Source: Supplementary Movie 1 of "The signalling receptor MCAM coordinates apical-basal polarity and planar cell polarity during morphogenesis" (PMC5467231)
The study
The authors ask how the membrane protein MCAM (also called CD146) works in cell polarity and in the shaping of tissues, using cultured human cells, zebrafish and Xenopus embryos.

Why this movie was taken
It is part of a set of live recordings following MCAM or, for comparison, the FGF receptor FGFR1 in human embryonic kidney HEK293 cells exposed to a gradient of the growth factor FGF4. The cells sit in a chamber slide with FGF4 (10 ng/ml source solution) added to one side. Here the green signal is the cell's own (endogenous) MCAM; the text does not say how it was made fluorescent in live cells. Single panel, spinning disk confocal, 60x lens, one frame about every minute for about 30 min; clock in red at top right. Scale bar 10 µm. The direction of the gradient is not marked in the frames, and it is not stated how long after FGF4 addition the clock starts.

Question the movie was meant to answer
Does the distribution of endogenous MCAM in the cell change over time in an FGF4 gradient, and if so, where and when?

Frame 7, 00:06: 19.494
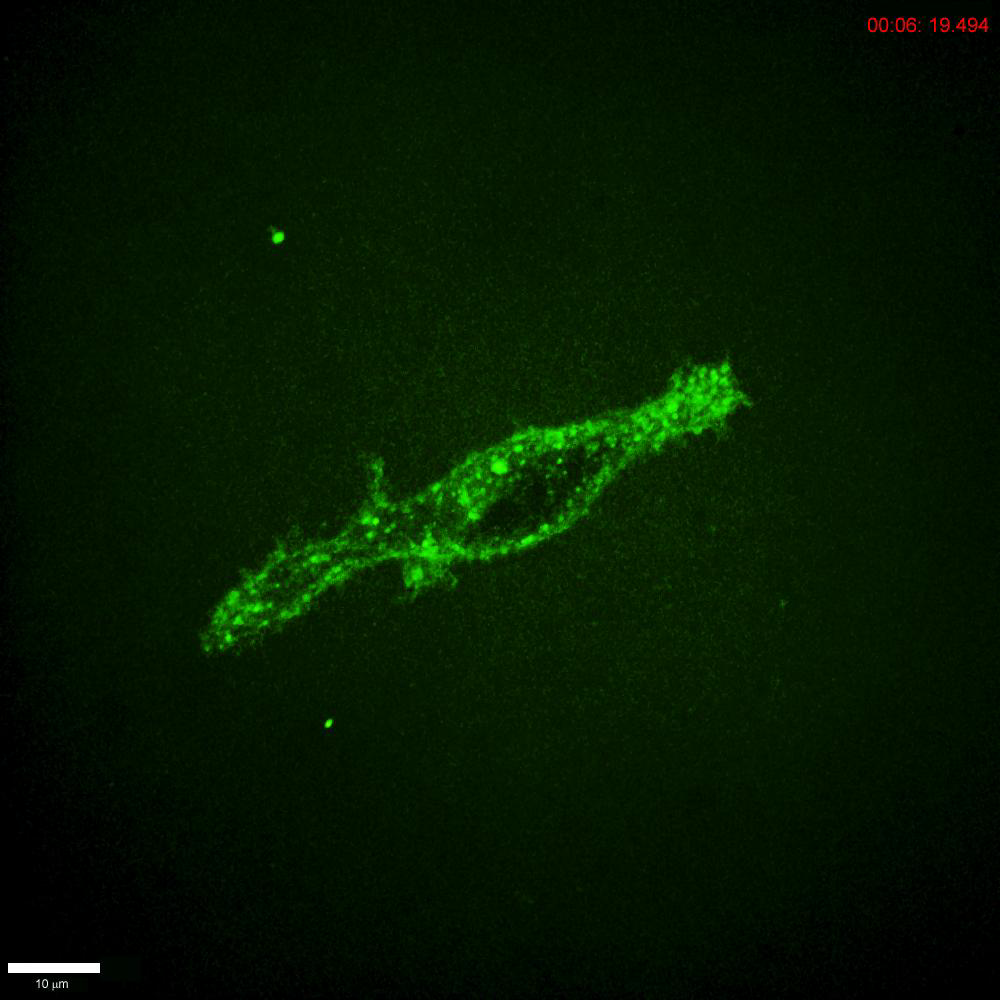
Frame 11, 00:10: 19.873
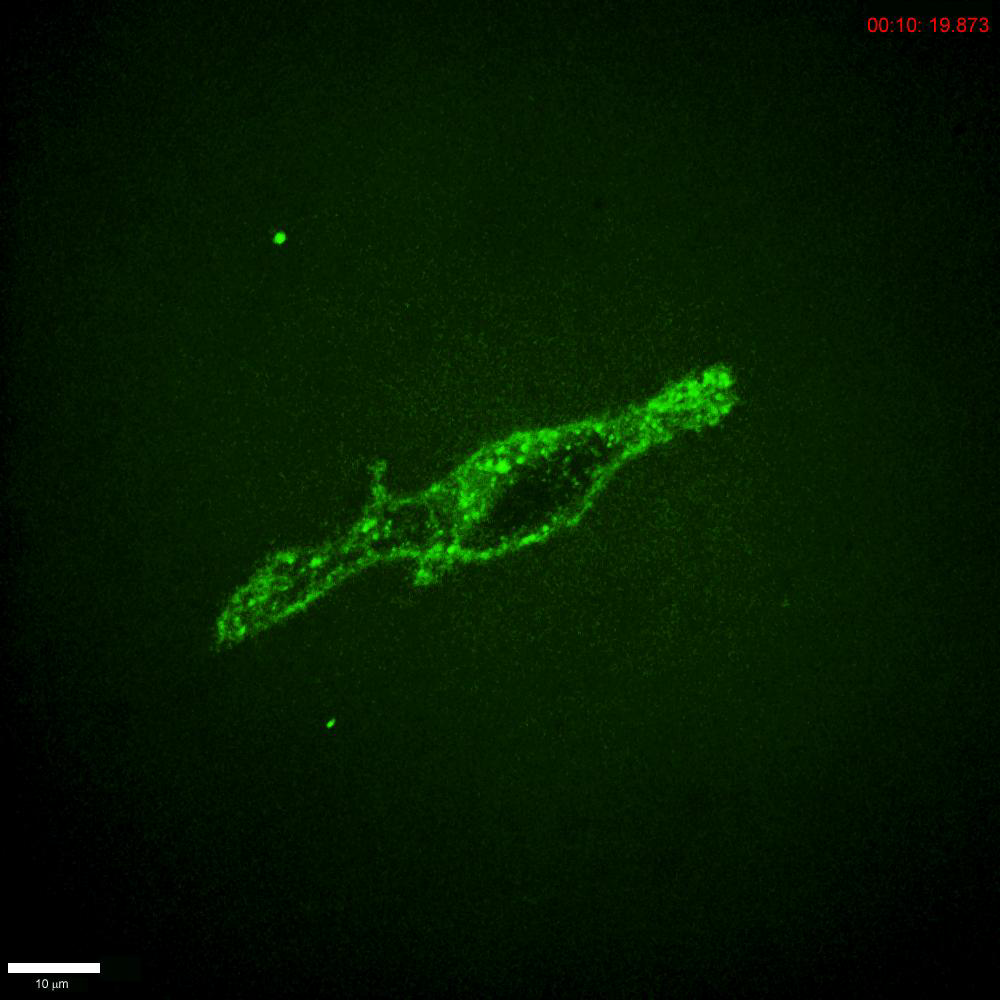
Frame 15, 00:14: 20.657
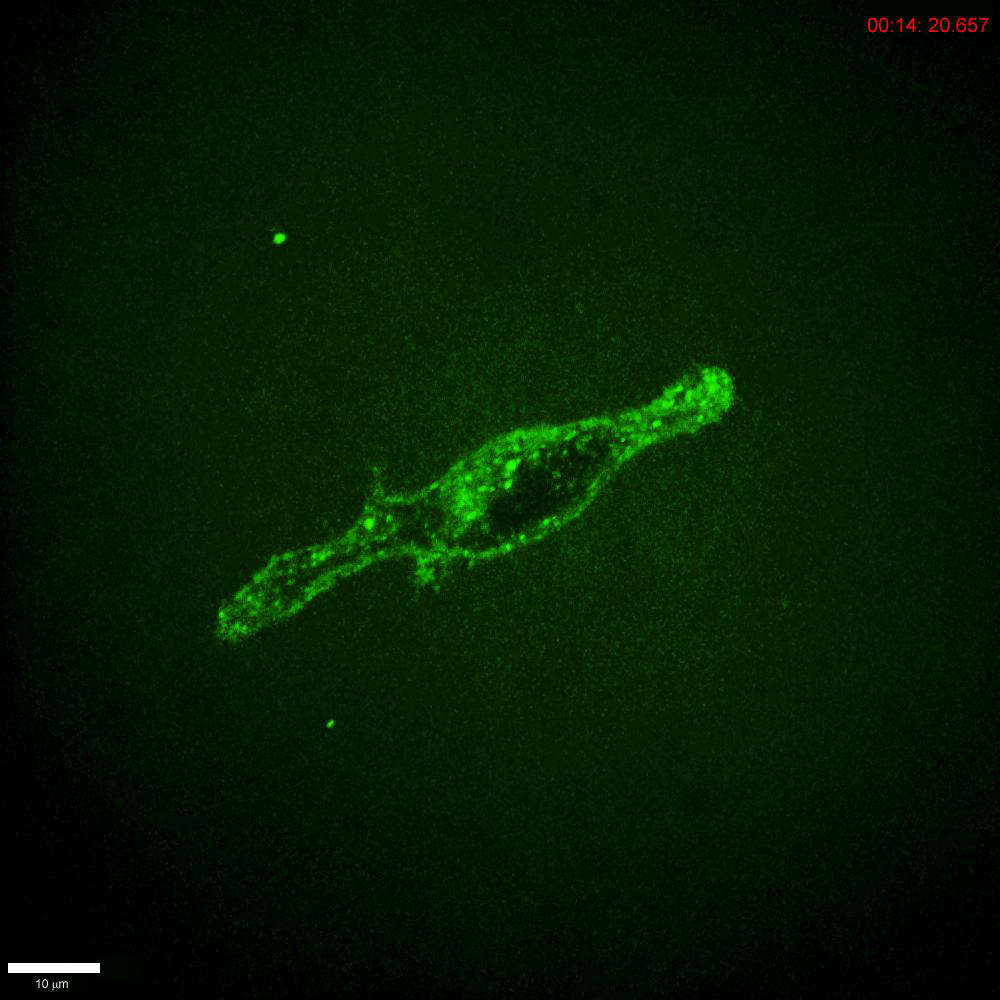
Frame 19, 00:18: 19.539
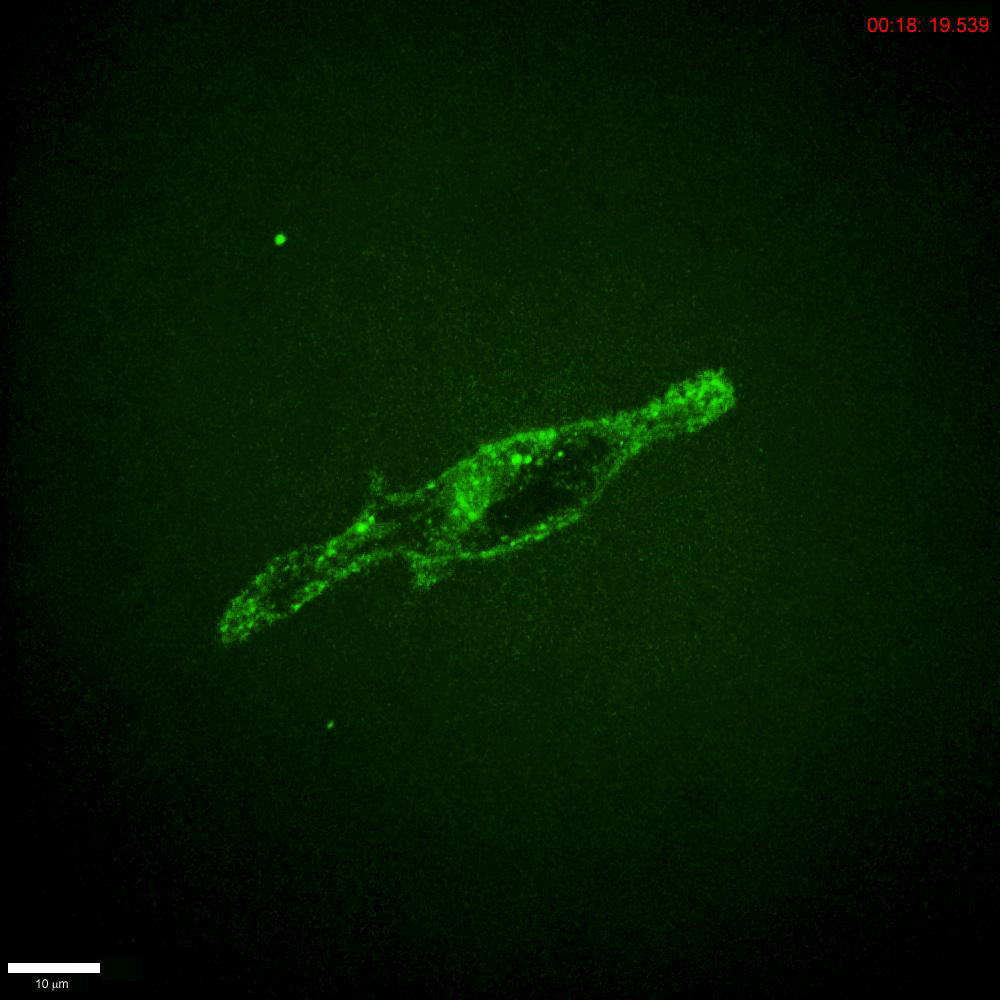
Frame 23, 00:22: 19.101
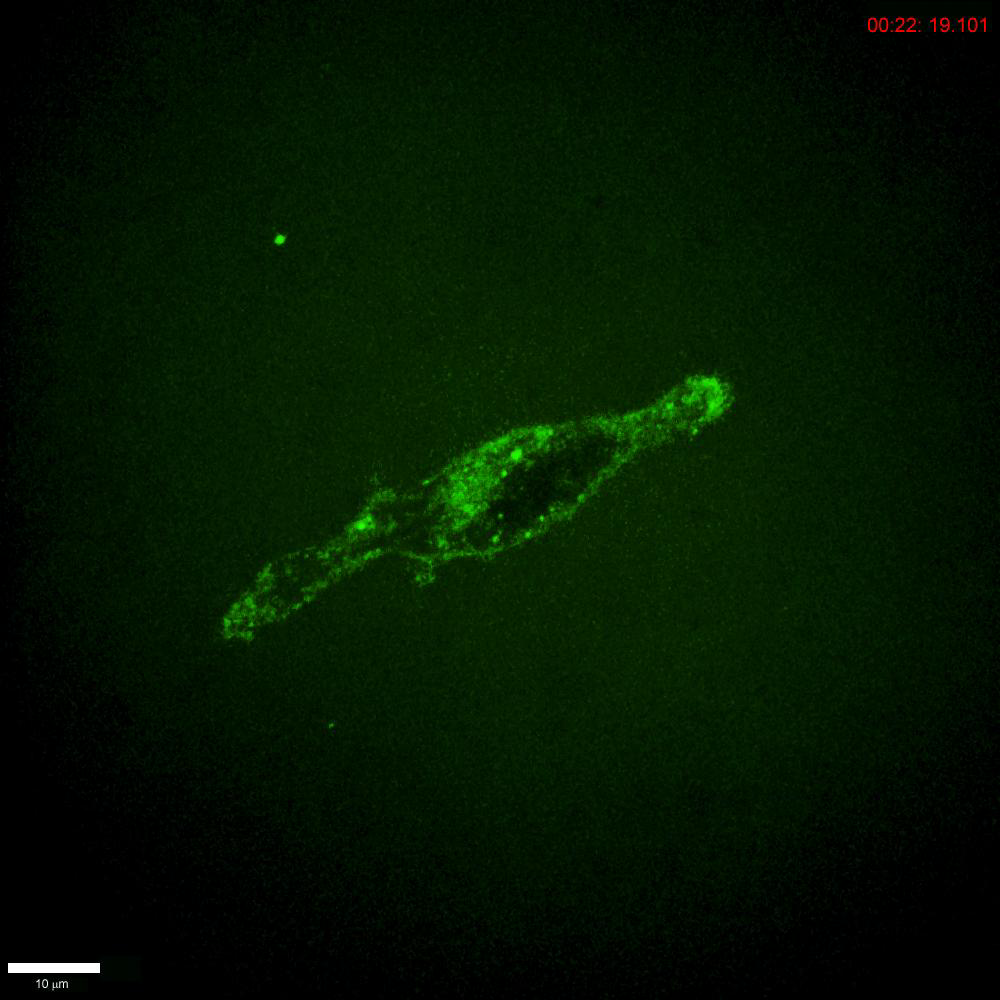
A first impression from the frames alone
MCAM becomes asymmetric across the short axis of the cell body, an axis the end-to-end comparison misses. Seen: early on, both flanks of the nucleus have an MCAM margin and scattered puncta. From about frame 14, and clearly by frames 20-31, one flank and the tongue-facing shoulder form a broad dense crescent that reaches the cell margin, while the opposite flank is reduced to a thin beaded line. The notes tested polarity mainly between the two tips, where the bias did not build. Inference: if the unmarked gradient crosses the cell body, this sideways asymmetry could be the actual polarized response. Because the crescent reaches the margin, it may include cortical or dorsal membrane as well as Golgi or recycling compartment. A tilted cell or a slow focus change could also produce it.

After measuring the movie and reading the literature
A cell's MCAM patch builds sideways, not FGF4-ward
In the one cell filmed, MCAM fades from one side of the cell body but stays in a dense patch beside the nucleus; by the end that patch sits at about a right angle to the FGF4 direction drawn in the paper, so the film does not show that FGF4 placed it there.

First, what speaks against the idea. If FGF4 drew MCAM to one flank, the dense patch should lie toward the source. The paper's Fig. 1f prints this same cell with FGF4 high at the top. Measured from the nucleus, the densest patch moves from 25 degrees right of up to 92 degrees left of up: it ends across the drawn gradient. The upper-right tip gains no share (0.253 to 0.245). The RFP-MCAM cell is biased from its first frame and the bias does not build; the FGFR1 cell's cortex drifts as much as this one's. The test that would decide, many cells with no or uniform FGF4, cannot be run: no such movie exists.

The observation itself stands, in one of one cell. Early on, both flanks carry an MCAM margin, with puncta around the upper and left side of the nucleus. Later a dense patch reaches the upper margin at the tongue-facing shoulder, and the lower flank is a thin beaded line. The upper-to-lower ratio rises from 1.9 to 5-6 with medium background, but only to 3.0 with nuclear background, which is safer because the nucleus becomes darker than the medium. A bias of 1.6 is present in frame 1 and grows by frames 4-8.

The change is mainly loss. The upper flank keeps about 0.9 of its signal, the lower cortex about half; yet the upper-right interior also falls to 0.35, and the cortex beside the patch stays balanced. So it is not a cortical crescent along the FGF4-facing side. The body as a whole gains share at the expense of the lower-left process (0.393 to 0.462 against 0.354 to 0.293).

Focus drift is real: a debris spot dims and flickers. It may enlarge the late values, but the rise starts while the spot is steady and does not follow its flicker.

The simplest account is a vesicle pool beside the nucleus that persists while MCAM fades elsewhere and the cell narrows. Internalisation, organelle identity and focus-free size are untested. Live labelling is undescribed; antibody-driven uptake, known for CD146 over hours, could contribute.

The source paper describes the cell as enriching MCAM at its anterior edge toward FGF4. Its fixed FGF4 cells do show peripheral MCAM. What remains is a caution: this example movie shows a juxtanuclear gathering, not tip enrichment. That applies to this one cell, not to the 45 of 50 the authors counted.

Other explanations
1. FGF4-directed transport set the direction (the paper's reading and the reader's inference), about 0.1. For: the upper flank faces the drawn source (short-axis normal about 30 degrees off); body edges shift upward about 0.8 and 1.6 um; FGFR1 whole-flank ratio does not rise. Against: patch direction moves from +25 to -92 degrees, away from the source; bias precedes; tip share 0.253 to 0.245; RFP bias does not build; FGFR1 cortex drifts as much. The decisive control (many cells, no or uniform FGF4) cannot be run here.
2. Focus change or tilt as main cause, about 0.2. For: spot flicker, nuclear haze lost (19 to -3), narrowing, spot/ratio level correlation. Against: early rise with steady spots, no detrended link, spot-matched frames 16 and 29 differ (3.9 and 6.9; medium background).
3. Antibody-driven uptake as a contributor (not exclusive), about 0.3. For: live label undescribed, soluble fluorescence seems to rise in the medium, antibody-induced CD146 uptake known (but over hours). Against: label unknown.
4. Cortical polarisation alone, about 0.05: cortex next to the patch is flat.

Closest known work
Nearest: PMC5467231 (source, opened): same cell; it reads the change as anterior-edge enrichment toward FGF4. Left over: the gathering is juxtanuclear, ends across the drawn gradient, and the tip gains no share, in this one cell. PMC5703611 (opened): MCAM polarised at myotube tips without an external gradient; its introduction summarises Witze 2008 (WNT5A, endocytosis, MCAM at the rear of melanoma cells); Witze 2008 itself not found. PMC5762510 (opened): an anti-CD146 antibody drives CD146 into acidic and Rab11 compartments over hours, no gradient. Abstracts only: PMC7593626, PMC5201024, PMC3846482, Golgi/centrosome reorientation in migration.

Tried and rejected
Medium-background ratio as the headline size (exaggerated; replaced by nuclear background). My first reading that the crescent faces FGF4 (true of the flank split, not of the patch direction). Cortex ratio as specific polarity (FGFR1 drifts equally). Adaptive-mask shares after frame 19 (mask lost the process; replaced by fixed mask). Last-frame nucleus centroid of a check (segmentation leak). Growing RFP-MCAM bias (absent).

